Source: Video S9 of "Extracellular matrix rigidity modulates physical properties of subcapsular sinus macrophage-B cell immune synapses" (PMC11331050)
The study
The authors culture subcapsular sinus macrophages (SSMs) from mouse lymph nodes and examine how they display antigen, as immune complexes (ICs) held on the cell surface, and what part the actin cytoskeleton plays in this.

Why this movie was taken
It belongs to a comparison of ICs on live SSMs treated with the drug solvent DMSO, mycalolide B (severs actin filaments) or jasplakinolide (stabilises actin filaments). This cell received jasplakinolide coupled to a fluorescent dye (SiR-Actin), so the drug also labels filamentous actin. Left panel, labelled SiR-Actin: actin filaments. Right panel, labelled Complexes: Cy3B-labelled ICs in the plasma membrane. Both are greyscale and appear inverted, with dark meaning signal. Raw wide-field epifluorescence; the methods describe a single plane focused on the dorsal (upper) membrane, at 37°C and 20 frames per second. The printed clock runs from 0.00 to 24.95 s over 500 frames. Pixel size 110 nm, so each panel is about 9.9 µm wide; no scale bar.

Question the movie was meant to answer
How do the ICs and the labelled actin behave over time in a cell treated with jasplakinolide?

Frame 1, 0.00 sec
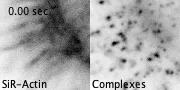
Subcapsular sinus macrophages line the lymph-facing side of a lymph node, where they catch incoming antigen and, unlike many macrophages, keep much of it intact on their surface for B cells to collect. Immune complexes are held by receptors, probably Fc and complement receptors, that sit in a fluid membrane above a cortical actin meshwork. In other cells this meshwork acts as fences and anchors that confine receptors, while filament turnover and myosin keep remodelling it. Here jasplakinolide, the ligand in SiR-Actin, binds filaments and slows their disassembly, so the experiment asks whether complexes still move when the actin is stabilised.

At the start, the macrophage has a dense filament band with an especially rich patch, and tapering bundles several micrometres long fan out from one side, perhaps ridges or protrusion roots. Blur from other depths means this is not purely cortex beneath the upper membrane. The complexes are dispersed as dozens of separate puncta, some paired or in short chains, and their uneven brightness probably reflects differing antigen load as well as focus. Many lie away from the densest actin, so bulk filament density alone does not set where they sit. Whether they are trapped or mobile cannot be judged from one frame.

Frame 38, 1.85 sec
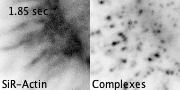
The macrophage is holding most of its immune complexes nearly still. The brighter puncta, including the close pairs and the short chain, keep their positions and spacing to well within a pixel or two (0.1–0.2 µm) over 1.85 s. A receptor diffusing freely at about 0.1 µm²/s, a plausible rate for a membrane protein, would typically travel most of a micrometre in that time, so these complexes are probably confined or anchored.

Tethering to the cortex or corralling by it could explain this, but so could multivalent complexes crosslinking many receptors and creating their own drag. Without the untreated cell, the stillness cannot be credited to jasplakinolide. Not every dim complex is as steady: a faint one beside a bright complex on the uppermost bundle begins to lose its place after about 1 s, which hints at local movement and not only focus.

The actin band and fanned bundles also keep their layout. That fits stabilised filaments, but in other cells bundles often persist for longer than two seconds without the drug.

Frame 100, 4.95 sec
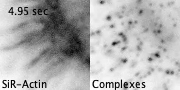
The macrophage continues to hold its bright immune complexes in place, but a few dim ones change position. The bright complexes, close pairs and short chain still keep their places to within about 0.1 µm after nearly 5 s. For a freely wandering particle that means an effective diffusion rate no higher than about 0.002 µm²/s, some fifty times below the plausible free-receptor rate used earlier.

The exceptions are informative. At about 2.7 s a dim complex leaves the end of a short row near the cell's lower region and settles about 0.7 µm away. The faint complex on the uppermost bundle now sits roughly half a micrometre farther out along it. At about 2 s a bright complex on a lower bundle steps by nearly 0.1 µm and then stays, unless an unresolved companion shifted the blend. Confinement is therefore strong but not absolute, and perhaps weaker for complexes that engage fewer receptors.

The filament band and bundles persist with no clear growth, loss or sliding; they and the complexes share a displacement of only a few tens of nanometres, so neither visibly moves over the other.

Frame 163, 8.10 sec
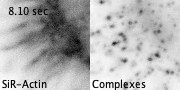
The macrophage still confines its bright immune complexes, and its visible actin does not reorganise around them. The bright puncta, close pairs and short chain remain within about 0.1 µm of their starting positions after 8 s, which keeps long-range diffusion below roughly 0.001 µm²/s. The complexes and the actin have moved together by only some 35 nm, about 4 nm/s, as expected from stage drift or slight creep of the whole cell, so the complexes are not visibly carried across the filaments.

One dim complex is looser. At about 6 s the faint complex on the uppermost bundle shifts back inward by about half a micrometre, to lie beside the bright complex on that bundle, and it is still there near 8 s. Movement between two places along a bundle could mean that filaments or a membrane ridge guide it, though one complex cannot show this. The bright complex next to it does not shift.

The complexes have lost about a fifth of their fluorescence, bright and dim alike, which points to bleaching and not to release or uptake. The main bundles and the compact actin focus beside the band keep their form. Stabilising filaments need not stop myosin pulling: in neuronal growth cones, jasplakinolide slowed actin flow without abolishing it (PMC3281045).

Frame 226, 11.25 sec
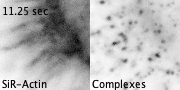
The macrophage keeps its bright immune complexes in the same places, while two dim ones make short hops. Bright single puncta, pairs and the short chain stay within about 0.1 µm of where they began after more than 11 s, and most of that small shift is shared with the actin. Relative to one another the well-separated ones wander by only about 10–20 nm, near the limit of localisation here.

Between about 8 and 9 s a dim complex disappears from one spot and a dim punctum settles about half a micrometre away, probably the same complex relocating. The faint complex on the uppermost bundle also moves outward again at about 8.5 s and remains there until about 11.3 s. Long pauses separated by quick hops suggest discrete holding sites, such as anchors or leaky fences, for these weakly labelled complexes. Brighter ones may carry more antigen and engage more receptors, which would hold them more firmly, but brightness is an indirect guide to that.

The actin scaffold holds: the band and fanned bundles keep their spacing and direction, and the compact focus by the uppermost bundle persists, varying no more than its neighbours. The hops occur without any visible actin rearrangement.

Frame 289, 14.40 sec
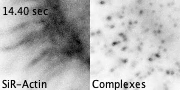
The macrophage keeps its bright immune complexes confined wherever they sit relative to the dense actin. Assuming the two panels are aligned, bright complexes over the filament-rich band and those over the paler membrane beyond the bundles are equally still, each wandering by only about 10–15 nm relative to the rest. Holding them therefore does not seem to need the thick actin structures. A thin cortical mesh too fine to resolve here could do it, as could crosslinking of many receptors by each complex. The complexes and actin have now shifted together by about 60 nm, some 4 nm/s. No bright complex disappears, so uptake is not evident, although all have dimmed to about 70% of their starting signal, probably by bleaching.

One dim complex moves again: at about 11.4 s the faint complex on the uppermost bundle returns inward to the place it occupied earlier, beside its bright neighbour, and stays there through 14.4 s. Returning to a former site fits a lasting trap or anchor better than free wandering.

The band, fanned bundles and compact focus by the uppermost bundle keep their layout, with no clear growth or sliding.

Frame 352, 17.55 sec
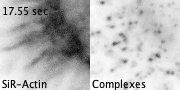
The macrophage shows no large-scale reorganisation over these three seconds: its bright immune complexes still sit within about 0.1 µm of where they began 17.5 s ago. The separated pairs are informative because their partners, about half a micrometre apart, keep the same spacing and orientation. Movement of the whole cell or stage cannot mimic or hide that, so each partner is probably held locally, unless a shared receptor cluster or patch of cortex links them.

A dim complex beyond the actin band behaves differently. At about 17 s it moves roughly half a micrometre and pauses at the new place, so a minority of complexes still shift between sites while their neighbours stay put. The faint complex on the uppermost bundle, by contrast, rests throughout at its inner site.

For a B cell, most of these complexes would be antigen at fixed sites. In other systems B cells use myosin IIa to extract membrane-presented antigen (PMC5986709), and firmer anchoring would be expected to change the force required, though nothing here tests that.

The actin band, bundles and compact focus also keep their layout, giving no evidence of filament rearrangement.

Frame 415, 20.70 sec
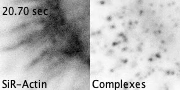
The macrophage keeps its bright immune complexes and its visible actin scaffold in place, while two dim complexes move between resting places. Bright complexes, pairs and the short chain remain within about 0.1 µm of where they began 20.7 s ago, and most of that shift is shared with the actin. The dim complex that moved at about 17 s is back near its starting place by about 18.4 s. At about 19 s the faint complex on the uppermost bundle moves outward once more by about half a micrometre, after some 7.5 s at its inner site. These hops, completed within a fraction of a second and followed by seconds of rest, show that this membrane still lets some complexes travel.

The fanned bundles keep their outlines. A fixed outline does not prove that the filaments inside are static: subunits could exchange, or filaments slide lengthwise, within an evenly labelled bundle without changing its shape. Jasplakinolide would be expected to slow that exchange, but this movie cannot measure it. The mycalolide B comparison is more telling about cause: severing filaments should free complexes held by actin, whereas complexes held mainly by receptor crosslinking should stay slow.

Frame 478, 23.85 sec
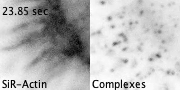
The macrophage still keeps its immune complexes confined as the recording nears its end, and none of the dim complexes seen to move earlier makes another clear hop in this interval. The bright complexes remain within about 0.1–0.15 µm of where they began 23.85 s ago, and nearly all of that displacement is common to the complexes and the actin, in the same direction at about 5 nm/s. A drift that moves both labels alike is probably stage drift or creep of the whole cell; it is not transport of complexes over the cortex.

Once that shared shift is set aside, well-separated bright complexes wander by only 10–20 nm, which puts their spread at roughly 10⁻⁵ µm²/s or less. A complex could still jiggle within its small patch at or below this limit. All the complexes, bright and dim, have faded to about 60% of their starting signal, which bleaching explains without uptake.

The fanned bundles keep their roots, tips and spacing, so the visible scaffold neither grows nor retracts. The cell thus combines mostly immobile complexes with a lasting actin layout, as expected if stabilised cortex holds receptors, but not proof of it. Twenty-four seconds is also short beside the minutes B cells often spend on antigen-bearing surfaces in other systems, so slow remodelling could still redistribute these complexes.

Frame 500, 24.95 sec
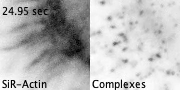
The macrophage ends the recording with its bright immune complexes still confined and no resolvable change over the last second. The bright complexes, pairs and short chain lie within about 0.1–0.2 µm of their positions at the start, 25 s ago, almost all of it a displacement they share with the actin, and the bundles keep their roots and directions.

Labelled filaments show that the jasplakinolide conjugate reached the actin, but not how far it slowed turnover. If it did so strongly, holding complexes does not require rapid filament renewal, and a standing cortex or receptor crosslinking would be enough. The movie therefore answers its question descriptively: most complexes and the visible actin stay put, while a few dim complexes hopped about half a micrometre and paused. Whether stabilisation tightened the confinement depends on tracking against the DMSO cells. Complexes on a LifeAct-GFP-labelled macrophage in another recording from this study rearrange more within 15 s, so such strong stillness is not universal, but that is a different cell with a different actin label.

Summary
Subcapsular sinus macrophages keep antigen on their surface for B cells, as immune complexes bound by receptors, probably Fc and complement receptors. The cortical actin beneath could anchor or corral those receptors, and crosslinking of many receptors by one complex could also hold it. In this jasplakinolide-treated cell, dozens of separate complexes stayed near their starting sites from 0.00 to 24.95 s. The bright ones moved about 0.12 µm, almost all of it a slow displacement in one direction, about 5 nm/s, that the actin shared. Relative to one another, well-separated bright complexes wandered by only about 10–20 nm. No bright complex visibly escaped or was taken up, close pairs kept their spacing, and complexes over dense actin and beyond it behaved alike.

A few dim complexes were exceptions. One left a short row at about 2.7 s and settled about 0.7 µm away; one probably relocated about half a micrometre at 8–9 s; one made an excursion of similar length at about 17–18 s and came back; and one on the uppermost bundle moved repeatedly between two places about half a micrometre apart (near 1–2, 6, 8.5, 11.4 and 19 s). Each rested between hops, mostly for seconds.

The filament band, fanned bundles and compact focus kept their layout, with only slight local fading. All the complexes dimmed steadily to about 60% of their starting signal, probably through bleaching.

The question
In this treated cell, most immune complexes stay locally confined and the labelled actin keeps its large-scale arrangement for 25 s, while a dim minority hops between sites. The movie answers the descriptive question clearly at this resolution, but only partly answers the mechanistic one. It cannot show that jasplakinolide caused or tightened the confinement, because the untreated cell is absent. In another recording from the study, complexes on a LifeAct-GFP macrophage rearranged more within 15 s, which fits tighter holding here, but the cell and actin label differ. The movie also cannot measure filament turnover inside a bundle. Tracking these complexes against those in DMSO and mycalolide B is needed.

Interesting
First, dim complexes hop and pause while bright ones stay. This could mean that complexes carrying less antigen engage fewer receptors and slip between anchors or fences, and the repeated moves along one bundle could mean that a ridge or filaments guide them. I am fairly sure of the hops and unsure of the cause, since brightness only roughly reports valency and identity across a hop is inferred. Tracking complexes of controlled valency at higher speed would test it.

Second, bright complexes seem equally confined over dense and sparse actin, yet complexes lie on locally raised actin somewhat more often than chance, about 65% against 44% of the area. A fine cortical mesh or receptor crosslinking could hold them, with ridges favouring where they gather. My confidence is moderate, since panel alignment is assumed and the enrichment is modest. Super-resolution actin imaging with fiducial beads in both channels would test it.

Third, a diffuse haze of complex signal roughly overlies the dense actin band, clearest at 0.00 and 4.95 s, and fades along with the puncta. It could come from complexes on folded or deeper membrane, from an internal store, or merely from out-of-focus light and autofluorescence in a thicker region. My confidence in its source is low. Confocal sections with surface-only quenching or acid stripping, and unlabelled control cells, would distinguish them.

